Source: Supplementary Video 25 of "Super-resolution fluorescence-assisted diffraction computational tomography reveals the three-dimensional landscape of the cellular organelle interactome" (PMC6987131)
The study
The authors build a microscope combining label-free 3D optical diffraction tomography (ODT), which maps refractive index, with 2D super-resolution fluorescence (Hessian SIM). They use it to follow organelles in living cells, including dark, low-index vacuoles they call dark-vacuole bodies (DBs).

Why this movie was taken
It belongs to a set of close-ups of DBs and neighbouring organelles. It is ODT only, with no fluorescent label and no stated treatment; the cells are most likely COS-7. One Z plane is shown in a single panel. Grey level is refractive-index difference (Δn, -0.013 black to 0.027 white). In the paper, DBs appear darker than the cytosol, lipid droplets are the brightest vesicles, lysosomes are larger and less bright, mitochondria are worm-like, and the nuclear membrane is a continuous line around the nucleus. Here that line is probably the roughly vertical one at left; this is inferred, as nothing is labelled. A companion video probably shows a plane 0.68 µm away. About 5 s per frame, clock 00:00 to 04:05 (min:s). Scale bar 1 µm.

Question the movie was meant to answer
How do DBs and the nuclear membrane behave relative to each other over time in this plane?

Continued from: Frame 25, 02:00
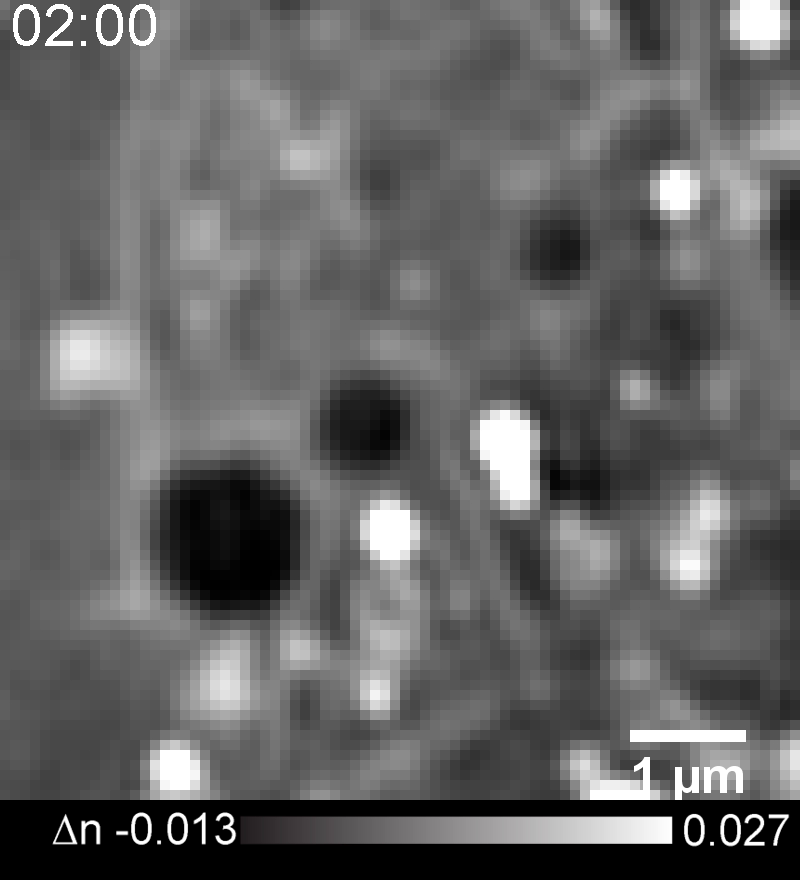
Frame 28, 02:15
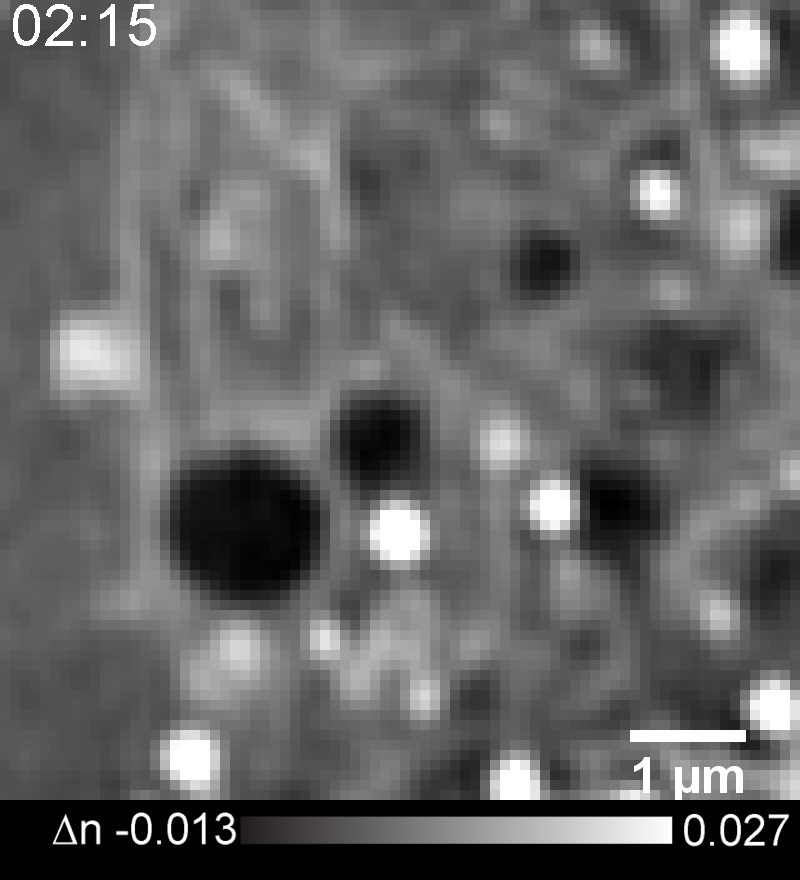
The largest DB leaves the site where it had seemed to settle, and the nuclear envelope partly relaxes with it. The DB first drifts 0.1–0.15 µm farther from the dense wedge over 10 s. In the last 5 s it reverses, moving about 0.25 µm back toward the wedge and 0.1 µm into the cytoplasm. The adjacent envelope moves outward by a similar 0.1 µm while the wedge stays put. So the earlier pause was not stable anchoring; the coupling persists, but pushing and shared pulling still look alike.

The middle DB shares the initial drift and then moves outward without reversing along the nucleus, so the two come closer without fusing.

The teardrop droplet first narrows at its waist; then one lobe vanishes as the other moves outward, and a dimmer body reappears about 0.65 µm away. This strongly supports two apposed droplets rather than coalescence, assuming the dimmer body is the lost lobe. The dark body beside them expands to about 0.7 µm, making a DB entering the plane likelier than diffraction.

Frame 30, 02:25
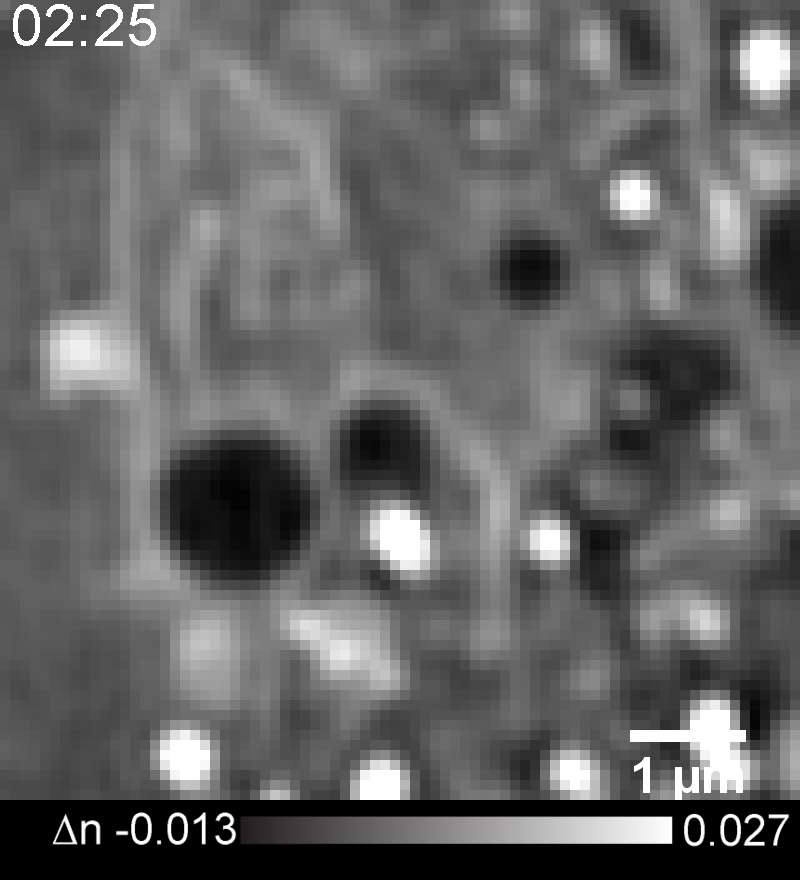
The largest DB resumes its slide toward the dense wedge, and this time the nuclear envelope shifts more as a whole. After settling back slightly for 5 s, the DB moves about 0.2 µm along the envelope, with only a slight inward component. The bright bend at its far end moves the same way, and so does the lipid droplet lying at that corner in the companion plane, so the bend need not be envelope alone. The envelope beside the DB, the stretch beyond the wedge and the wedge itself all move 0.05–0.1 µm into the nucleus, which suggests a small nuclear movement rather than DB pressure alone.

The middle DB shifts only about 0.1 µm away from the wedge without returning, then partly fades, probably as its section changes; there is no sign of fusion.

Farther out, the dark body beside the former teardrop droplet shrinks to a crescent, then a sliver, while the broad pale DB darkens around a paler spot. Changing sections or soft, deformable vacuoles could explain both. Near the middle DB, a thin strand becomes a clear arch, and its droplet turns oval, perhaps as a second one overlaps it.

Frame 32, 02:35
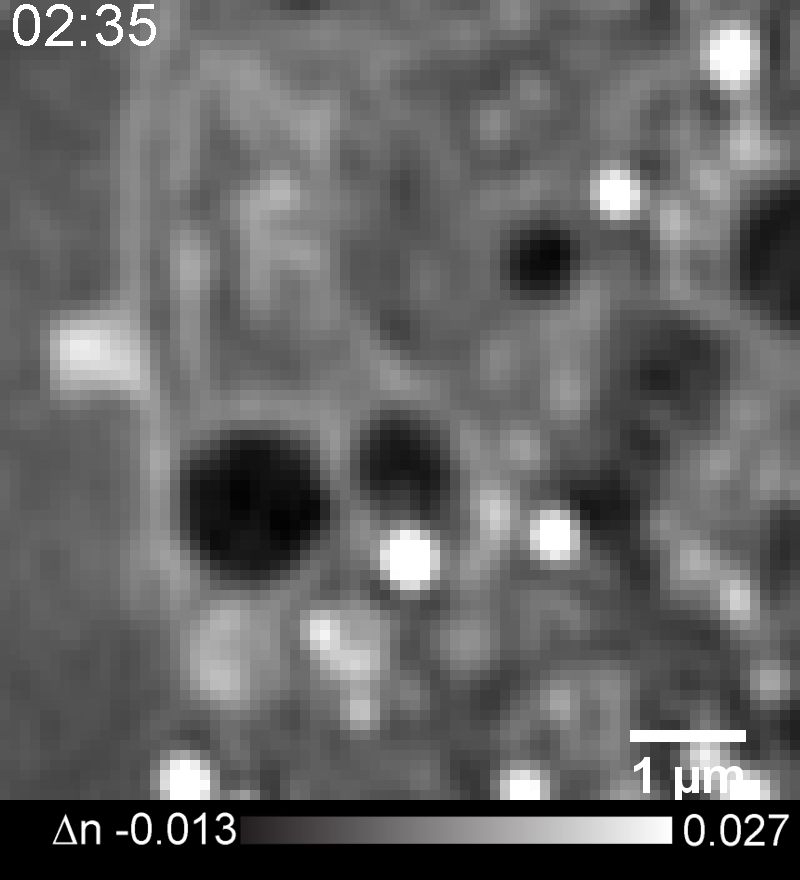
The nucleus now appears to rock back toward the cytoplasm, with the perinuclear organelles moving the same way. The largest DB moves outward steadily, about 0.15 µm in 10 s. The envelope beside it follows by roughly 0.1 µm, and the wedge and the stretch beyond it shift 0.05–0.1 µm, mostly in the second step. That reverses the recent inward shift and supports small nuclear movement. The bend at the DB's far end also straightens; local recovery may be superimposed, although the lipid droplet underlying that corner in the companion plane moves off along the nucleus at the same time.

The middle DB barely moves, then steps about 0.2 µm outward; it keeps its gap from the largest DB. Beyond them, the droplet near the smallest DB and a large DB at the field's edge move toward the nucleus, so whole-field drift is unlikely.

The arched strand breaks into spots, probably by leaving the plane, though fragmentation is possible. The elongated probable lysosome resolves into dense spots, perhaps clustered vesicles. The middle DB's oval droplet becomes round, consistent with an overlapping neighbour leaving.

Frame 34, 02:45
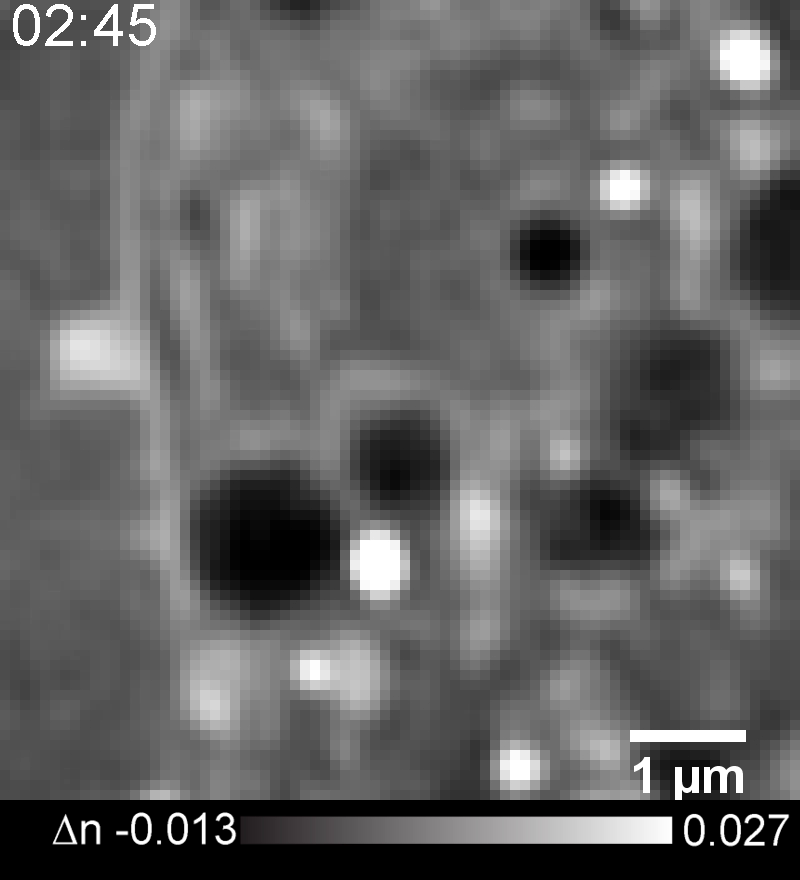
The largest DB slides along the nucleus again without indenting it. In the first 5 s it drifts about 0.1 µm into the cytoplasm; in the next 5 s it moves about 0.3 µm away from the dense wedge. The nuclear envelope stays nearly straight beside it and the wedge holds still, so the nuclear rocking has paused and the load again seems to depend on inward movement.

The pale body ahead of the DB and the cluster of dense spots shift the same way in that second step, while a droplet farther out moves oppositely, so local cytoplasmic motion probably carries them. The middle DB hardly moves and regains a round outline. Its droplet shifts about 0.3 µm toward the nucleus, ending close beside the largest DB; contact cannot be resolved.

The arched strand's spots rejoin into a rod, favouring a changing section over fragmentation. Farther out, the dark sliver widens into a DB, as its neighbouring droplet moves off and dims.

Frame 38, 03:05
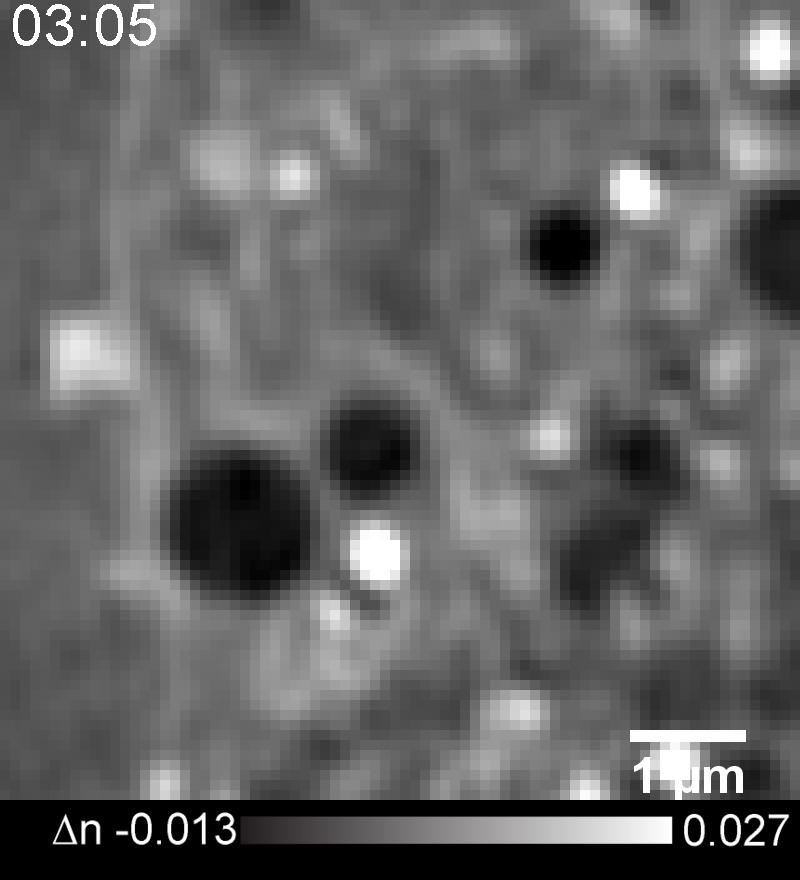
The largest DB returns toward the nucleus, and the nuclear envelope bows inward again. For 15 s the DB mostly jitters beside the envelope, creeping about 0.15 µm toward the dense wedge; in the last 5 s it moves about 0.15 µm inward. The adjacent envelope retreats by a similar distance, but gradually over the last 15 s, while the wedge and the stretch beyond it shift less than 0.1 µm. Local indentation is therefore probably superimposed on small nuclear movement. A dense spot appears at the envelope beside the DB at 03:00, exactly where the companion plane holds a lipid droplet, and the blur that follows is probably this droplet extending through depth. The smallest DB moves slightly outward, ruling out whole-field drift.

The middle DB makes its main move 5 s earlier, stepping about 0.4 µm toward the wedge and nucleus, so one shared push is unlikely. Its droplet stays nearly still and its gap from the largest DB widens to about 0.3 µm, so their closeness was not a lasting attachment.

Farther out, the broad pale DB fades, then a smaller dark body appears against its elongating neighbour. Contact or overlap is possible, but they do not round up into one vacuole, so this is not evidence of fusion.

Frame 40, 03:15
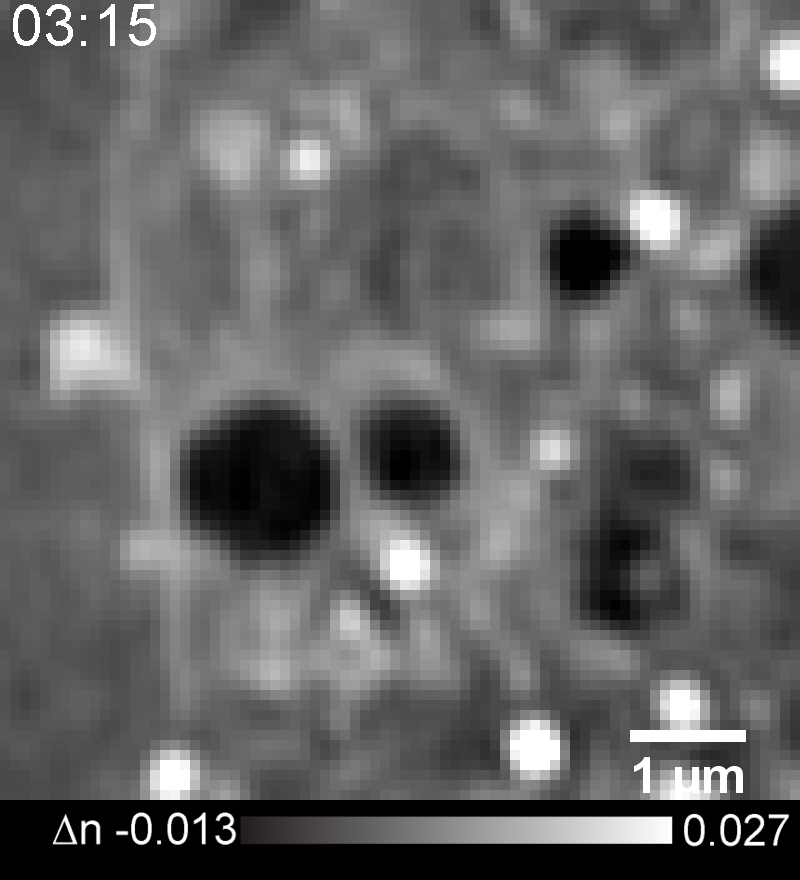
The largest DB swings back toward the dense wedge and away from the nucleus, and the nuclear envelope again relaxes outward. The DB shifts about 0.1 µm in the first 5 s, then about 0.3 µm, mostly along the envelope. The adjacent envelope recovers by 0.1–0.15 µm while the wedge and the stretch beyond it hold still. This fits local unloading, though joint pulling remains possible. The bright corner beside the DB moves too, but it overlies the lipid droplet of the companion plane, so it is a poor guide to membrane shape.

The middle DB moves about 0.3 µm outward, mostly in that second step, and its gap from the largest DB persists. The smallest DB and several droplets also shift outward, by 0.1–0.3 µm. With the wedge stationary, this is probably regional cytoplasmic motion, perhaps cytoskeletal, rather than field drift.

Farther out, the elongated DB becomes C-shaped around a paler body. That body sits within about 0.05 µm of a lipid droplet in the companion plane, so it is probably the droplet's edge showing through depth. The DB may cup the droplet or merely overlap it; this plane does not establish a dent. The dark body above it fades, with no sign of fusion.

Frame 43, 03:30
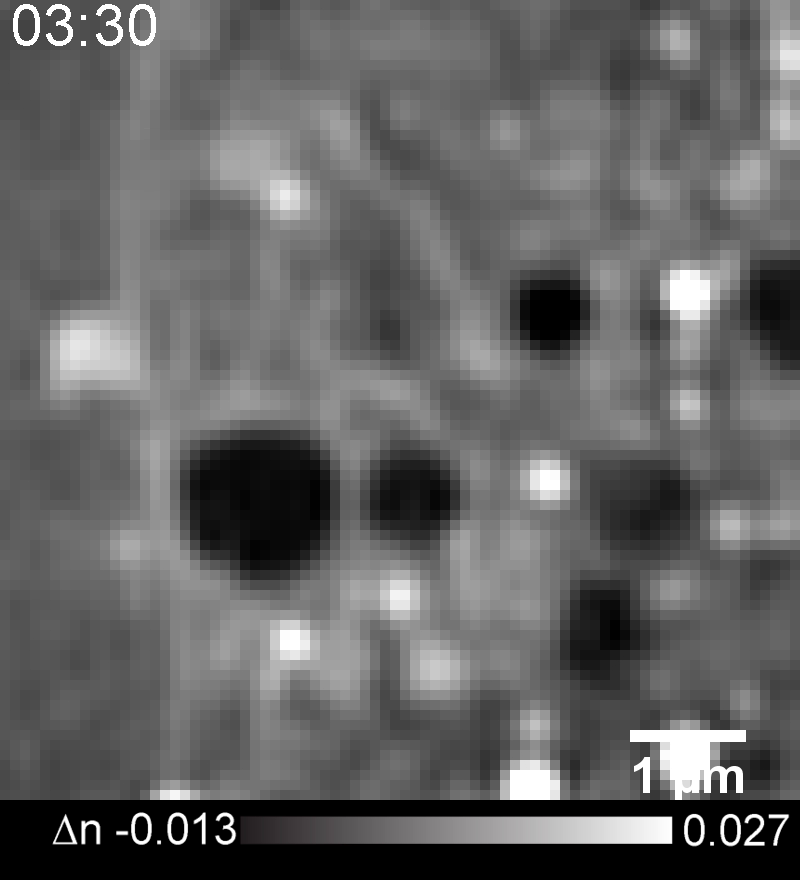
The perinuclear cytoplasm now slides along a nearly stationary nucleus, and its organelles move broadly together. All three compact DBs, the DB at the field's edge and most lipid droplets shift the same way along the nucleus by about 0.2–0.6 µm, carrying the largest and middle DBs away from the dense wedge. The wedge holds still, so this is not whole-field drift. Cytoskeletal flow is a plausible driver. The largest DB lags: it barely moves for 5 s, then speeds up to cover about 0.2 µm. The middle DB travels about 0.4 µm, mostly in the last 10 s. The nuclear envelope beside the largest DB stays nearly in place, again showing that sliding need not indent it further.

The smallest DB also moves toward the nucleus while its droplet moves outward, so the flow is not rigid.

Farther out, the C-shaped DB seems to join the dark body above it, then they separate, favouring apposition or overlap over fusion. Its hollow closes as the paler body clears it. That body keeps matching the lipid droplet in the companion plane throughout, so a DB and a droplet passing at different depths would explain the C without a dent, although a soft vacuole cupping the droplet remains possible.

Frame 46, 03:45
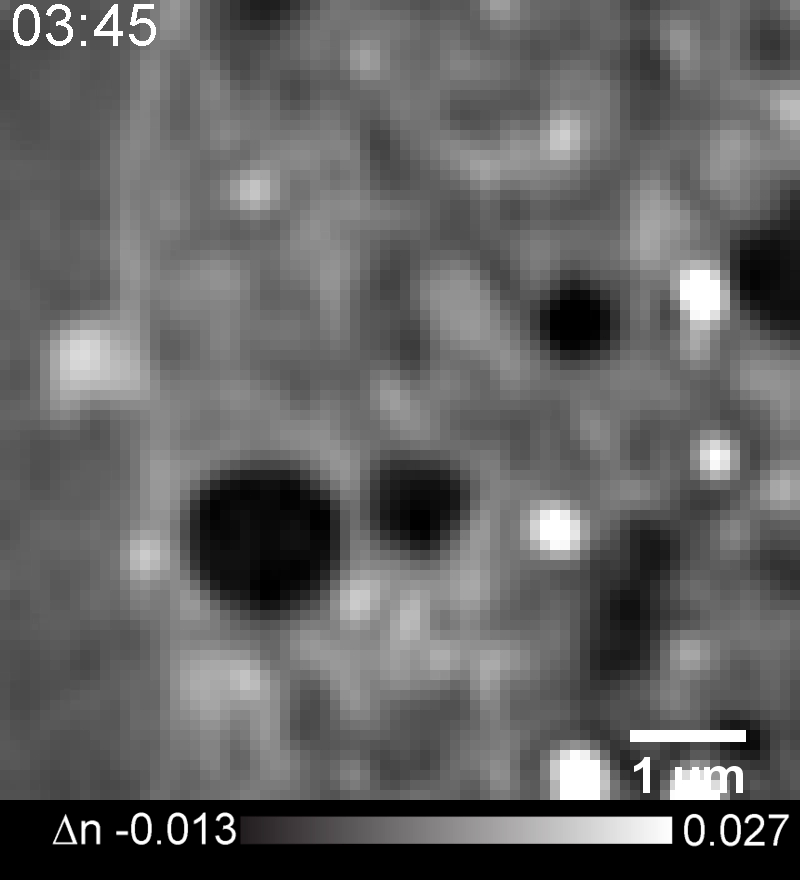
The largest DB keeps sliding along the nucleus, but the broad shared motion breaks up. This DB creeps for 5 s, moves about 0.2 µm farther from the dense wedge in the next 5 s, then slows. The nuclear envelope and wedge stay nearly in place, so sliding again adds no visible indentation. The middle DB lags, shifting only about 0.1 µm in the last 5 s. The smallest DB and two droplets edge toward the nucleus, then jump 0.3–0.5 µm outward in that final step. This staggered timing argues against a single flow and suggests separate cytoskeletal forces. A dense spot strengthens at the envelope beside the largest DB. It lies directly over a lipid droplet in the companion plane, so it is that droplet reaching into this section, lodged at the nuclear flank of the DB.

Farther out, the former C-shaped DB and the dark body above it fade into an irregular strip, then reappear as one elongated, 1.4 µm profile. Fusion is possible, but without rounding, apposed or overlapping soft vacuoles remain likelier.

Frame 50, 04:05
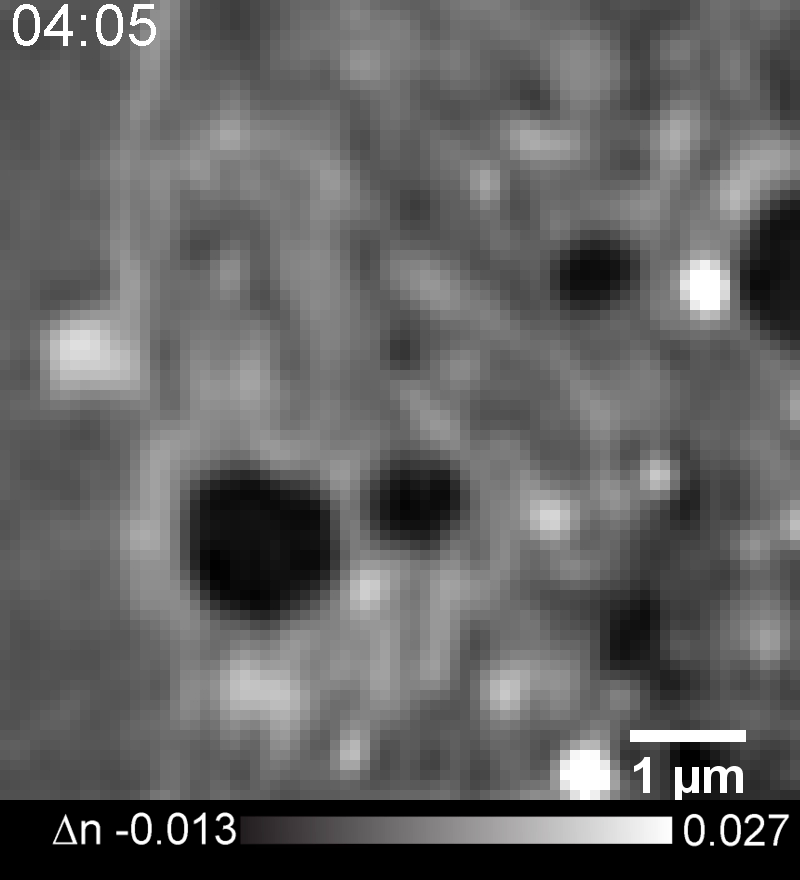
The largest DB ends the movie almost where this interval began, jittering rather than sliding. After 5 s of little movement, it edges about 0.15 µm toward the nucleus over 10 s, then recoils. The nuclear envelope ends as a broader arc around it, at most 0.1 µm farther inward, while the wedge holds still. The spot at the envelope dims here, yet the lipid droplet remains in the companion plane, so the droplet probably contributes to the arc's thickness, with tilt in depth or membrane beside the DB as other possibilities.

The middle DB makes a similar small excursion and return without fusing. The smallest DB instead travels about 0.4 µm parallel to the nucleus, mostly in the first 10 s, while its droplet barely moves, so local forces persist. It flattens slightly here while deepening and widening to about 0.75 µm in the companion plane, so it is shifting in depth and now spans both. Beyond the middle DB, a roughly 2 µm strand emerges, probably a mitochondrion or ER tubule.

The elongated DB profile shrinks to a sliver, then partly re-expands without rounding, further weakening the case for fusion. Overall, the largest DB and envelope often move together, but this plane resolves neither contact nor the force responsible.

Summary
Dark-vacuole bodies (DBs), probably dilute, fluid-filled vacuoles, move through crowded cytoplasm beside a nuclear envelope that yields and recovers. The largest DB is about 1.25–1.3 µm across at the start and end; its profile narrows to about 1.1–1.15 µm around 00:15–00:40 while widening in the companion plane, so it shifts in depth. It moves toward the envelope early (00:00–00:35), and the envelope bows inward beside it; both move back by 00:50. They swing outward at 01:10–01:15, then inward, with the deepest bow at about 01:35–02:00. By 02:45 the envelope is nearly straight again. The DB then slides along the nucleus, with another inward excursion at 03:05, and ends beside a broader, thickened arc at 04:05. The dense wedge on the nuclear side moves little, so most of the bending is local, with small nuclear shifts at 01:45 and 02:25–02:35.

Neighbouring DBs, lipid droplets and a probable lysosome sometimes move together (01:35, 03:30) but often diverge, which suggests several local forces, probably cytoskeletal. The fading of the middle DB (00:35–01:00) and of the smallest DB (01:35–01:50) is movement in depth, because each is dark in the companion plane at those times. The three compact DBs never visibly fuse.

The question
The movie answers it partly. The largest DB stays beside the probable nuclear envelope for four minutes, and their inward and outward movements are often matched: compare 00:00, 01:00, 02:00 and 02:45. Beside the DB the nuclear edge shifts about half as far as the DB itself and less with distance, while the stretch beyond the wedge does not follow it, so the coupling is local. Movement along the nucleus usually adds no indentation (02:45, 03:30). The narrow space between them says little: it stays near 0.25 µm throughout, but DBs far from the nucleus have a rim at the same distance. The DB may push the envelope directly or through a thin layer, or one force may move both. A lipid droplet in the companion plane, probably 0.68 µm away, lies at the DB's nuclear flank from about 01:35 to the end, so the load may not be the DB alone. Contact and force are unresolved, and the envelope itself is identified only by inference.

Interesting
1. The smallest DB's profile widens from about 0.45 µm at 00:00 to about 0.65 µm at 04:05. It moves in depth, but when it spans both planes it is about 0.6 µm wide in each at 01:05 and about 0.75 µm in each at 04:00 by the same measure, so a changing section alone explains this poorly. Swelling, flattening or fusion with unseen vesicles could; confidence is low to moderate. Volume measured from the full ODT stack, with and without osmotic or fusion inhibitors, would decide.

2. A lipid droplet appears lodged between the largest DB and the nucleus. Its companion-plane position coincides with the dense spot seen here at 03:00–03:55 and with the thick envelope stretch at 04:05, which lies only about 0.1 µm farther inward than at 02:45 and only alongside the droplet. The droplet may help indent the nucleus, or merely show through from its own depth. Confidence is high for its position and low for any load. Lamin and lipid-droplet labels in 3D, with lamin A/C depletion or cytoskeletal drugs, would separate these.

3. A DB farther out becomes C-shaped around a paler body at 03:15 and loses the hollow by 03:30. The paler body matches a lipid droplet in the companion plane from 03:10 to 03:30, so overlap in depth may explain the C without any dent; alternatively a slack vacuole cups the droplet. Confidence is high for the droplet and low for a dent. Membrane labelling with fast volumetric imaging, plus a hypotonic shift that should make a slack DB round and taut, would test this.

